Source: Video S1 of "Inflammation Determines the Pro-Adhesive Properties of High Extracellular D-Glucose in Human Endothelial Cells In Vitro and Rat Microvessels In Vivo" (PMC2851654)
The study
The authors ask how extracellular D-glucose and the pro-inflammatory cytokine IL-1β, separately and together, affect interactions between leukocytes and endothelium, using human umbilical vein endothelial cells (HUVEC) in culture and rat mesenteric microvessels.

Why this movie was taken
It is the baseline condition of the flow chamber assay. A confluent HUVEC monolayer on a glass coverslip was kept for 18 h in 5.5 mmol/L D-glucose without IL-1β, then placed in a parallel plate flow chamber at 37°C. HL60 leukocytes (human cell line, 1.5×10^6 cells/mL) were drawn across it for 2 min at 0.26 mL/min (shear stress 0.5 dynes/cm²). Single-panel phase contrast, x200, inverted microscope; no fluorescent marker. At least 5 fields were recorded per monolayer, 10 s each; the first and last frames look like different fields, so the view may change. Frame interval, scale bar and flow direction are not given. The text at top and bottom is a video codec watermark.

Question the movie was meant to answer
How do perfused leukocytes behave as they pass over the endothelial monolayer in this condition, and do any interact with it?

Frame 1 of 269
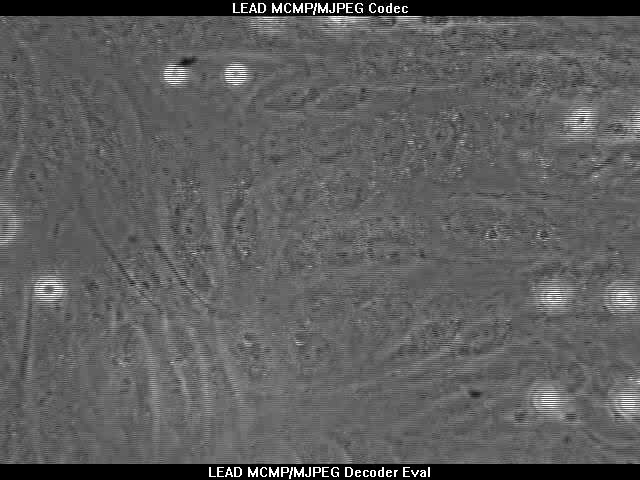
The system is a model vessel wall: a confluent HUVEC monolayer facing a stream of HL60 leukocytes. The endothelial cells lie flat and spread, with granular cytoplasm around faint nuclei and long, thin borders or ridges between neighbours, and no obvious gap in the sheet. The HL60 cells are round and refractile, as expected of unspread cells in suspension.

In inflamed vessels, endothelium displays selectins that catch passing leukocytes through brief bonds, so they roll. Chemokine-activated integrins then bind ICAM-1 and VCAM-1 and hold them firmly. IL-1β raises E-selectin and both integrin ligands in HUVEC (PMC8672219). This monolayer received only normal glucose, so it should probably show few of these molecules, and the assay asks whether 0.5 dynes/cm², a gentle shear that favours capture, lets any cell stick.

About ten bright profiles are present, most of them in side-by-side pairs. HUVEC nuclei and granules are doubled along the same line, so the stage is moving and interlaced video catches everything twice; there are fewer HL60 cells than profiles. The leukocyte pairs are spaced wider than the HUVEC pairs, by roughly a quarter to half a cell diameter, so these HL60 cells are also sliding over the sheet rather than riding on it. None is visibly flattened, but one frame cannot rule out slower interactions elsewhere.

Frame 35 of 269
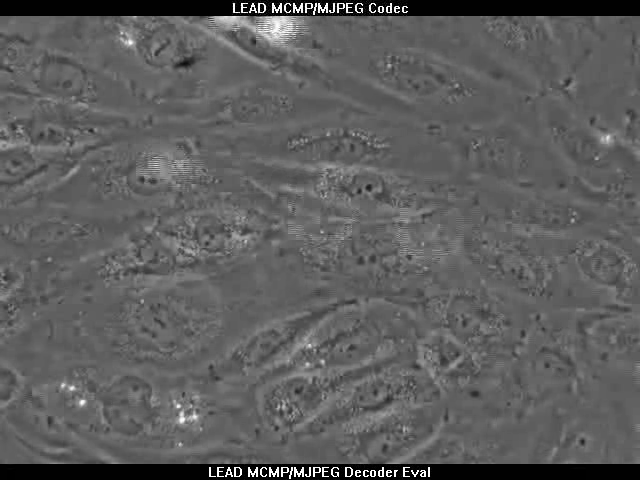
The HL60 cells are being carried over the resting endothelium, not captured by it. Once the view settles on a new part of the monolayer, each cell keeps moving in one direction along a nearly straight path, without pausing or flattening. Brighter cells advance about half to one diameter in an ordinary frame, while a dim, defocused one goes faster. This fits laminar flow, where cells nearer the wall travel more slowly, so slower passage alone is not evidence of rolling. Selectin bonds should produce much slower, jerky motion.

The endothelial cells form a continuous sheet, with nuclei, nucleoli and perinuclear granules visible; their growing sharpness follows the settling picture, not activation. The small bright clusters that stay with the sheet are smaller than HL60 cells, probably granules or debris. The lack of arrest fits sparse E-selectin and integrin ligands, though these are not measured here.

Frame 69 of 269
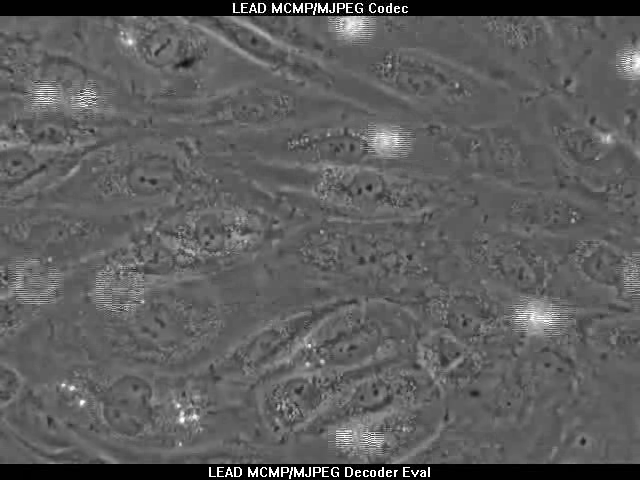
The resting endothelium is still letting HL60 cells pass without holding any. Individual cells can be followed across several endothelial cells in nearly parallel, straight paths, each keeping roughly its own speed as it passes over nuclei and junctions, so no part of the sheet acts as a capture site. A loose group of leukocytes crosses and clears within this interval, and new ones replace them. Their number changes with the supply in the stream, not because cells accumulate.

The slowest compact cells move about two-thirds of a diameter in an ordinary frame. If this is video rate and the cells are 12 µm wide, that is roughly 220–250 µm/s, plausible for a free cell close to the wall at this shear. HL60 cells can roll on P-selectin at comparable shear (PMC10164934), but selectin rolling is usually only a few to tens of µm/s. Broad, defocused cells appear as widely spaced interlaced pairs over a now stationary monolayer, so they move faster, as expected higher in the laminar stream.

The endothelial cells show no visible shape change or gaps, which fits a surface that is probably poor in selectins, though brief touches could be missed.

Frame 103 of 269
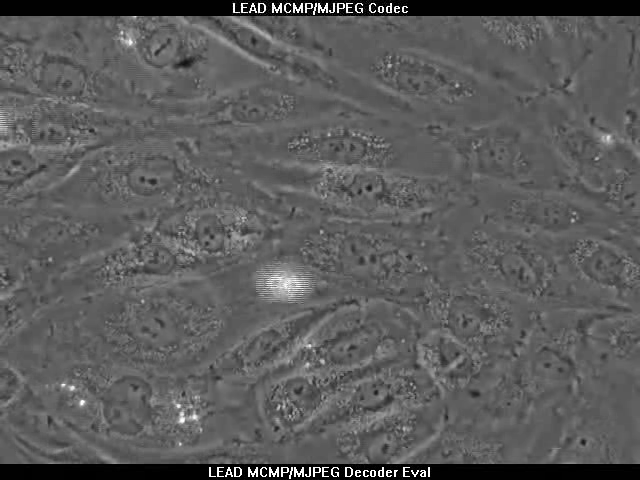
The resting endothelium has let almost every HL60 cell wash away: several crossed during this interval, yet only one remains within the field and another is leaving at its downstream edge. Because the monolayer is otherwise clear, this thinning is stronger evidence against firm adhesion than watching crowded cells pass. It probably reflects a lull in the incoming suspension.

Individual leukocytes keep nearly constant speed along parallel paths, the slower ones advancing about 0.6–0.7 of an apparent diameter per ordinary frame. A faint, doubled cell starts upstream of a compact one, then is well ahead of it six frames later. The likely cause is a height difference in the laminar stream, with the faster cell farther from the wall. Selectin tethers would instead produce abrupt slowing or pauses, and none is evident, though contacts shorter than the sampled interval could escape notice.

The HUVEC keep their outlines and remain a continuous sheet. The small bright clusters also stay put, supporting their earlier reading as granules or debris rather than captured leukocytes.

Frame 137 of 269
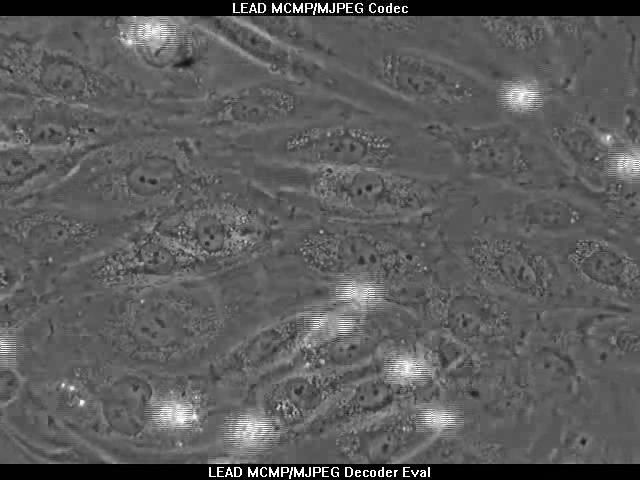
A new wave of HL60 cells reaches the resting endothelium and is carried across it without any visible capture, so the nearly empty field of the last note reflected uneven supply. About nine leukocytes are now present, but the early arrivals have already left downstream. One can be followed across almost the whole field at a steady 0.6 of its apparent diameter per ordinary frame, with no pause at any junction or nucleus.

Others keep steady speeds up to about twice that, and faint, widely doubled cells go several times faster, probably higher in the laminar stream. The leukocyte covering the granule cluster beside a large, pale HUVEC nucleus is not adherent, because different cells have passed over the same spot in turn.

The slowest cells travel near 200 µm/s, assuming 12 µm cells and video rate. That suits free near-wall travel at this shear, and exceeds typical selectin rolling. The monolayer itself is unchanged.

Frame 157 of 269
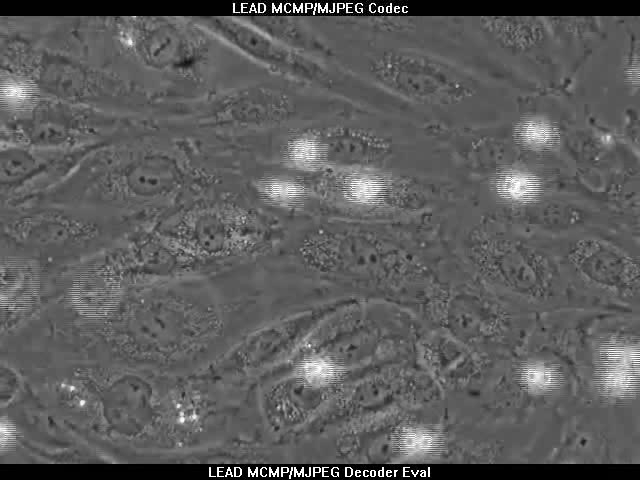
The resting endothelium remains non-adhesive even as supply rises to about eleven HL60 cells. Of the leukocytes present in the last note, only one is still here: it entered at the upstream edge and has now crossed almost the whole field in 20 frames. The rest have washed out, so the higher count is turnover, not accumulation. The granule cluster beside the large HUVEC nucleus is uncovered again, confirming that its leukocyte was only passing.

Every fifth frame all cells jump about twice as far together, then resume their own pace. Bonds would act on cells one by one, so skipped video frames are the likely cause.

One leukocyte does change speed by itself. It starts among the slowest, near 190 µm/s, speeds up by about a third while crossing elongated HUVEC, and gains on its neighbour, which keeps its pace. It was probably lifted slightly away from the wall; release from a brief weak contact cannot be excluded, but it never stops. Faint, widely doubled cells cross in a few frames, fitting faster flow higher in the chamber. The monolayer is unchanged.

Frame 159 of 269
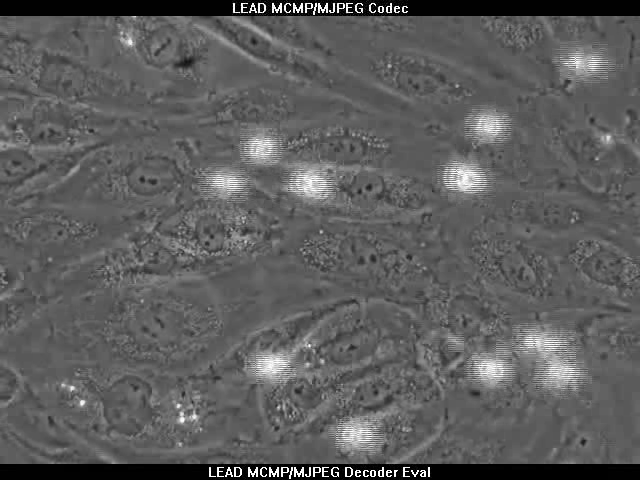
The resting endothelium holds none of the HL60 cells over these two frames. All ten compact leukocytes visible at both times keep moving downstream, most at roughly 0.6–0.8 of their apparent diameter per frame. In the companion IL-1β movie, rolling HL60 cells shift by only about 0.02–0.04 of a diameter per frame, so none here is in that range, though two frames cannot rule out a very brief touch.

One leukocyte uncovers a HUVEC nucleus and another uncovers granules, both unchanged in appearance, so the leukocytes were simply passing overhead.

Two upstream cells that overlapped at first now draw apart, the more smeared one overtaking at more than one diameter per frame. They are therefore probably separate cells at different heights in the laminar stream, not a bound clump. The faint cell downstream, probably one cell caught twice, leaves within a single frame, fitting much faster flow higher above the wall.

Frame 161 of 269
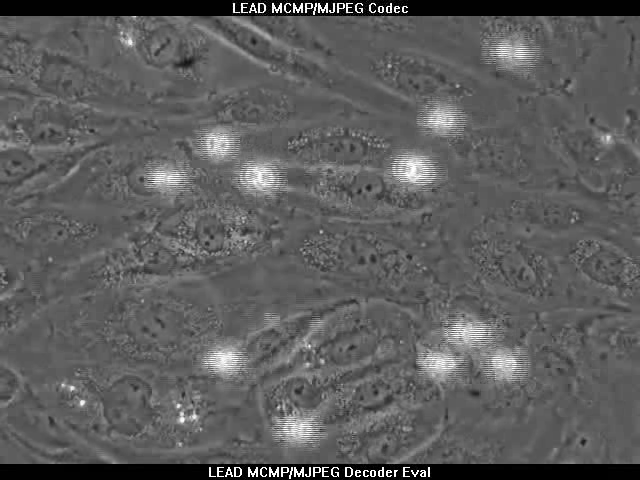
The resting endothelium still captures no HL60 cell: all eleven bright leukocytes move downstream together, each advancing about 0.6–1.0 of its apparent diameter per frame. At video rate with 12 µm cells, the slowest travels near 200 µm/s, well above typical selectin rolling.

In the upstream trio, the leukocyte that had overlapped its neighbour pulls further ahead and closes on the next one. Neither neighbour slows or is dragged along, so a height difference in the laminar stream explains this better than cell-cell binding.

A faint, small pair crosses at about two and a half cell diameters per frame, and its two images are spaced by half its advance per frame. This supports one particle caught twice per interlaced frame, and evenly timed frames here. It could be an HL60 cell above focus or a fragment. Another leukocyte clears HUVEC granules without disturbing them, and the sheet is unchanged.

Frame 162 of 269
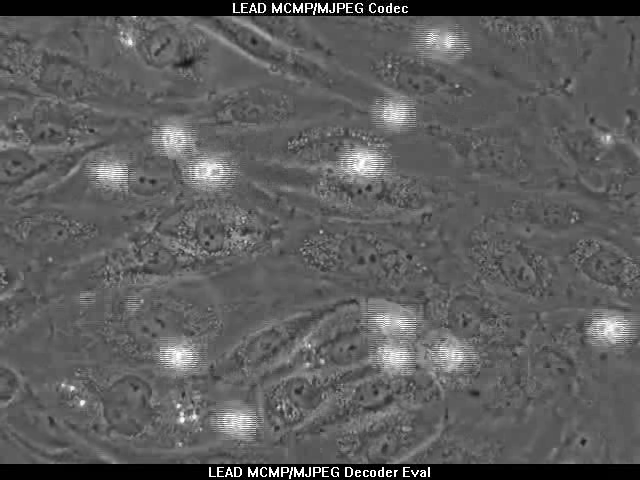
The resting endothelium still lets every HL60 cell go by: all eleven bright leukocytes move on downstream and a twelfth enters at the upstream edge. Their advance is nearly double that of recent frames, about 1.2–2.1 apparent diameters, and the faint particle jumps about five. Yet its paired images, if this is the same particle, keep the same spacing, so its speed within the frame has not changed. A skipped video frame therefore explains the larger step better than a flow surge, and it falls where the five-frame rhythm predicts.

In the upstream trio, the faster leukocyte draws level with and slightly passes its slower neighbour, which keeps moving, so the two probably travel at different heights rather than bound together. HUVEC nuclei reappear intact behind passing leukocytes, and the sheet is unchanged.

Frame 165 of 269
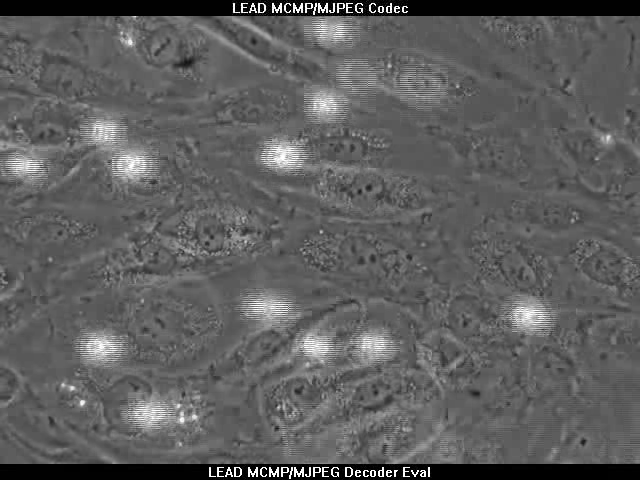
The resting endothelium still captures no HL60 cell: all twelve compact leukocytes from the last note are still in view and have moved downstream. Their advance is back to roughly 0.6–1.1 apparent diameters per frame, in even steps, which supports a skipped frame rather than a flow surge behind the earlier jump.

The faster leukocyte of the trio has pulled clear of the other two, which continue at their own pace. That weakens cell-cell binding further and favours different heights in the stream. Another leukocyte crosses the bright HUVEC granules, which reappear unchanged.

A ring-like, defocused HL60 cell enters and travels about three to five times faster. Its two images are spaced by about half its advance, so it is one cell, at perhaps 1100–1200 µm/s if HL60 cells are 12 µm wide. At about 70 s⁻¹ shear rate, assuming aqueous medium, this speed needs only some 16 µm of height. Even such cells, about 10 µm clear of the surface, would have to settle before they could touch the endothelium.

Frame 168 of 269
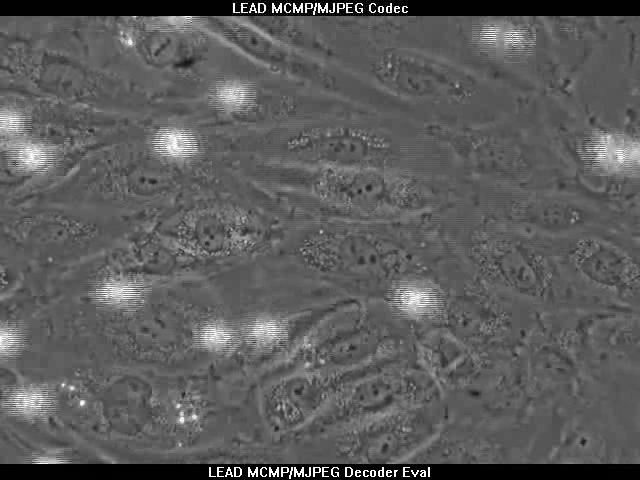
The resting endothelium still catches none of the HL60 cells as this group washes out downstream and new leukocytes arrive upstream. Those followed throughout keep moving at about 0.6–1.1 apparent diameters per ordinary step. One doubled step shared by every cell, slow or fast, comes five frames after the last such jump, so it is another dropped frame, perhaps a regular one from conversion between 30 and 25 frames per second.

Spacing between cells does not depend on timing. Two neighbouring leukocytes travel almost in tandem across several HUVEC, their gap hardly changing. A bond between either one and the endothelium should have braked it and changed that gap abruptly. They probably share nearly the same height in the stream. Elsewhere, one leukocyte gradually gains on another, which fits a small height difference.

The fast ring-like cell is gone after crossing most of the field. HUVEC nuclei and granules reappear unchanged beneath departed cells.

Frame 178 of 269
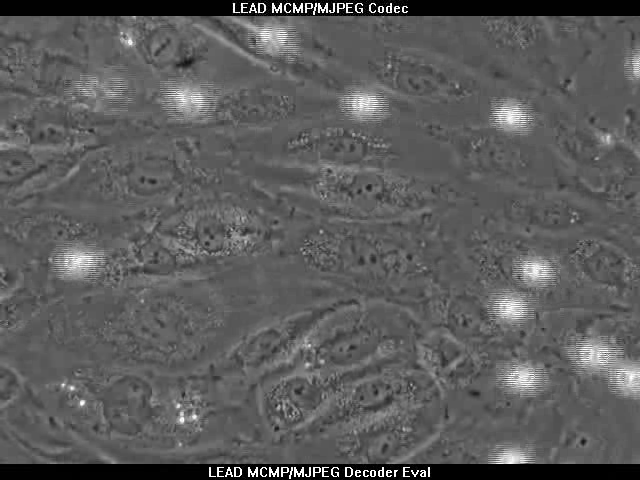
The resting endothelium still captures no HL60 cell. Most leukocytes from the last note have washed out and a fresh group enters upstream. One compact cell stays in view throughout and crosses about half the field, holding an even pace over several HUVEC. The tandem pair keeps nearly the same gap until its leading cell exits, so neither was braked by a bond.

The broad upstream profile resolves into two leukocytes: a faint, defocused one draws ahead of a sharper one, which is neither stopped nor dragged along. They probably overlapped while travelling at different heights. A fainter ring-like cell seems to cross six to seven times faster than compact cells, fitting a higher streamline.

Shared larger steps recur every five frames, strengthening the dropped-frame explanation and giving no sign of pump pulsation. The HUVEC sheet is unchanged.

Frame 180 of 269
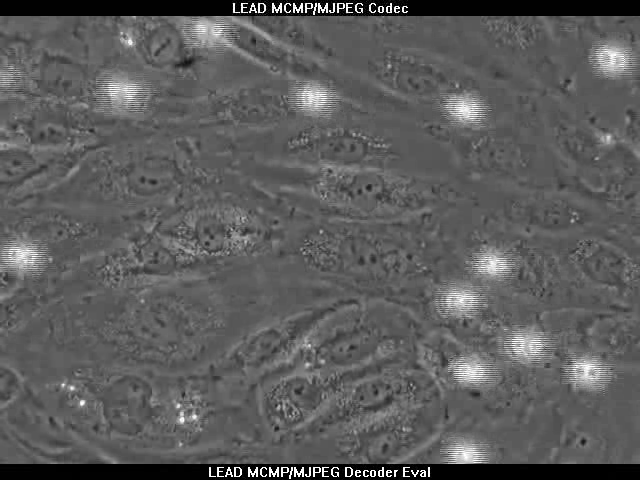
The resting endothelium still captures no HL60 cell: all twelve compact leukocytes remain in view and move downstream in two nearly even steps of about 0.6–1.0 apparent diameter. They share the same slight sideways slant, as expected if the stream alone carries them, and the even steps fit the gap between dropped frames.

Near the upstream edge, two overlapping leukocytes separate. The more smeared one nearly doubles its lead while its neighbour keeps pace with the slower cells, so they probably overlapped at different heights rather than being bound. The faint cell that had drawn ahead of a sharper one reaches the downstream edge at about 1.3 diameters per frame, its paired images again spaced by about half its advance, consistent with one cell on a faster streamline.

The HUVEC sheet is unchanged. One downstream HUVEC has a dark bar inside a rounded, pale nucleus. The nucleus keeps a sharp outline and is about as large as its neighbours', and another HUVEC nucleus holds a similar short bar, so this is more likely an elongated nucleolus than a metaphase plate.

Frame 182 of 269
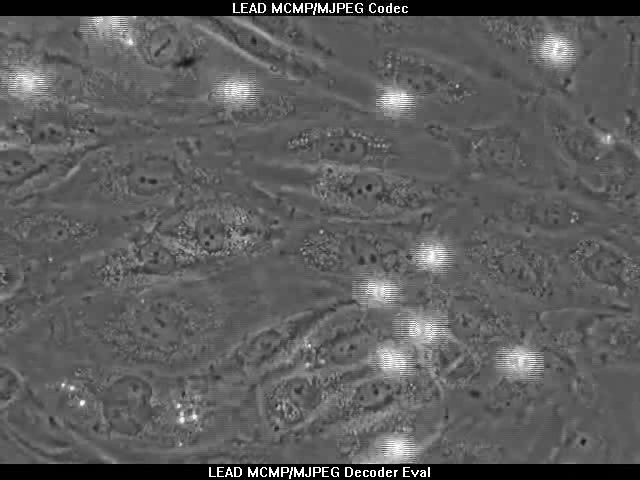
The resting endothelium still captures no HL60 cell: eleven of the twelve compact leukocytes remain in view and keep moving downstream, while the twelfth and the faint, faster one leave at the downstream edge. The second step is about twice the first for every cell, slow or fast, and falls where the five-frame rhythm predicts, so a dropped frame rather than a flow surge explains it. Allowing for that, even the slowest leukocyte covers about half an apparent diameter per interval, too fast for typical selectin rolling.

Within the downstream cluster, one more smeared leukocyte closes on the slower cell ahead, roughly halving its lag. Neither brakes, so the faster cell is probably on a slightly higher streamline.

Another leukocyte passes the HUVEC containing the dark bar and reaches the bright granules next to it. The bar and the outlined nucleus around it are unchanged, which still fits an elongated nucleolus, and HUVEC detail reappears intact behind departed cells.

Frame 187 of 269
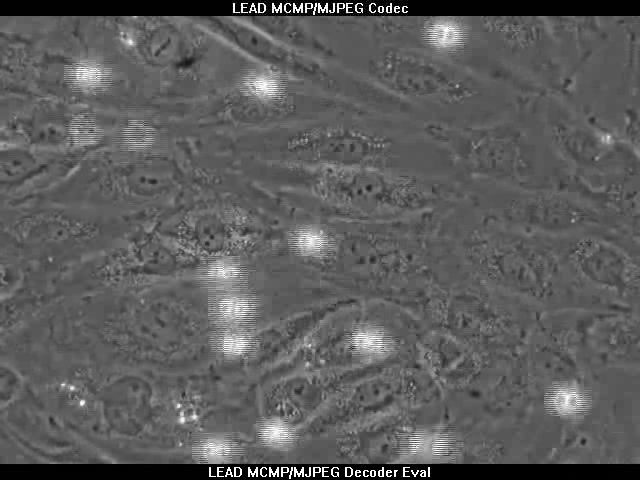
The resting endothelium still captures no HL60 cell: nine of the eleven compact leukocytes stay in view and move downstream, two wash out and three enter. After four even steps, every cell makes a double step exactly where the five-frame rhythm predicts. A faint ring-like leukocyte, several times faster, doubles its step too, yet its paired images keep the same spacing. Its speed within the frame was therefore unchanged, confirming a dropped frame rather than a flow surge.

In the downstream cluster, the more smeared leukocyte draws level with one neighbour and nearly catches another. Both neighbours keep their own pace, so the group is probably a chance overlap of cells at different heights, without a cell-cell bond. Even the slowest leukocyte advances about half an apparent diameter per true interval, too fast for typical selectin rolling.

HUVEC granules reappear intact behind passing leukocytes, and the outlined nucleus with its dark bar, probably a long nucleolus, is unchanged.

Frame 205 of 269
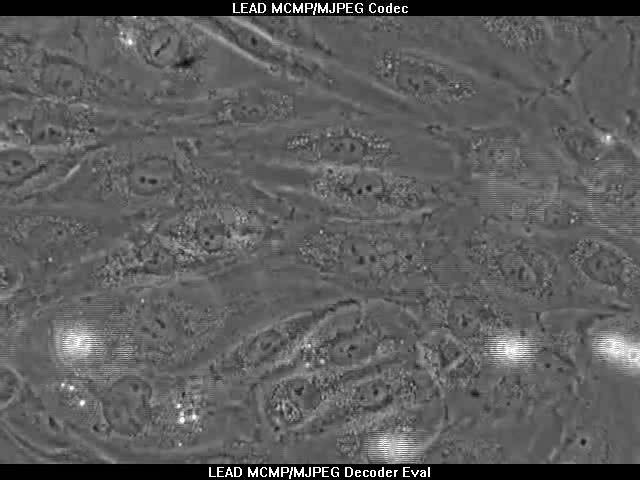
The resting endothelium has again let a whole wave of HL60 cells wash away. Of the twelve compact leukocytes in the last note, only the most upstream one remains, and it has crossed about three-quarters of the field, passing over HUVEC junctions, nuclei and granules without stopping. Its pace varies only as the five-frame dropped-frame rhythm predicts. Since the field nearly emptied and nothing stayed behind, firm adhesion here is unlikely; a very brief touch remains possible.

The downstream cluster separates as it leaves: its middle leukocyte overtakes one neighbour while the third lags. Nearby, a smeared cell passes a compact one that keeps its pace. Both fit chance overlaps at different heights rather than cell-cell bonds. A ring-like leukocyte also overtakes the surviving cell at about four times its speed, probably higher in the stream.

New HL60 cells arrive upstream, so supply is resuming. The HUVEC sheet is unchanged, and the dark bar stays the same within its sharply outlined nucleus.

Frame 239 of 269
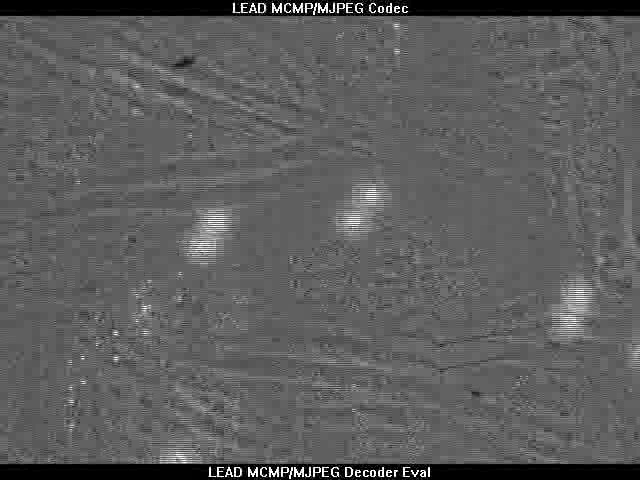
The resting endothelium lets another HL60 wave pass without capture, and then the stage begins carrying the monolayer to a new area. Before the move, the slowest compact leukocyte holds a steady pace of a little under half an apparent diameter per ordinary frame, near 160 µm/s, from near the upstream edge across most of the field, while another leukocyte overtakes it. This fits free travel nearer the wall better than jerky selectin rolling.

The stage movement offers a further test. Interlacing doubles everything, but bright HUVEC granules separate only along the stage's motion, whereas bright HL60 pairs are also offset downstream by an amount matching their usual speed. Those leukocytes are therefore still sliding over the endothelium, not riding with it. One mottled, rounded object, about as wide as an HL60 cell but dimmer, lacked that offset and moved exactly with the sheet for the four frames it was in view. It is probably a granular part of the monolayer, though an attached cell cannot be excluded. The streaked HUVEC outlines reflect motion, not retraction, so monolayer integrity cannot be judged now.

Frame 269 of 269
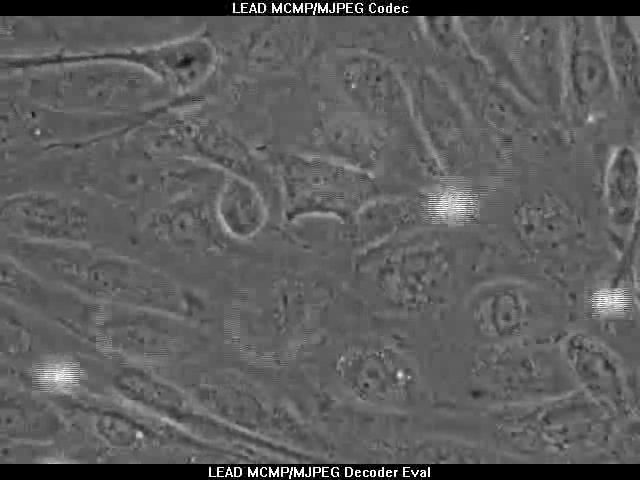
A second part of the resting endothelium looks just as non-adhesive. This area had probably been under the same stream all along, yet no HL60 cell is attached when the stage settles. Those passing afterward keep moving, most of them washing out before the end. One compact leukocyte crosses about three-quarters of the field in 15 frames at a steady pace, about 0.7–0.8 of its apparent diameter per ordinary frame, with no pause of the kind selectin bonds would cause. Near a looped HUVEC border, one leukocyte overtakes a slower neighbour, and the border reappears unchanged. Very widely doubled, ghostly cells fit much faster streamlines higher up. Some video frames repeat during the move, so pauses there could not be judged.

With the view still, the HUVEC again form an apparently continuous sheet, confirming that the streaks came from stage motion. Curved bright rims probably mark thick or overlapping cell edges. A dark spot over one elongated cell stayed fixed while the sheet moved, so it is optical dirt, not a condensed nucleus.

Sparse selectins and integrin ligands would explain this baseline, but neither was measured, and very brief contacts remain possible.

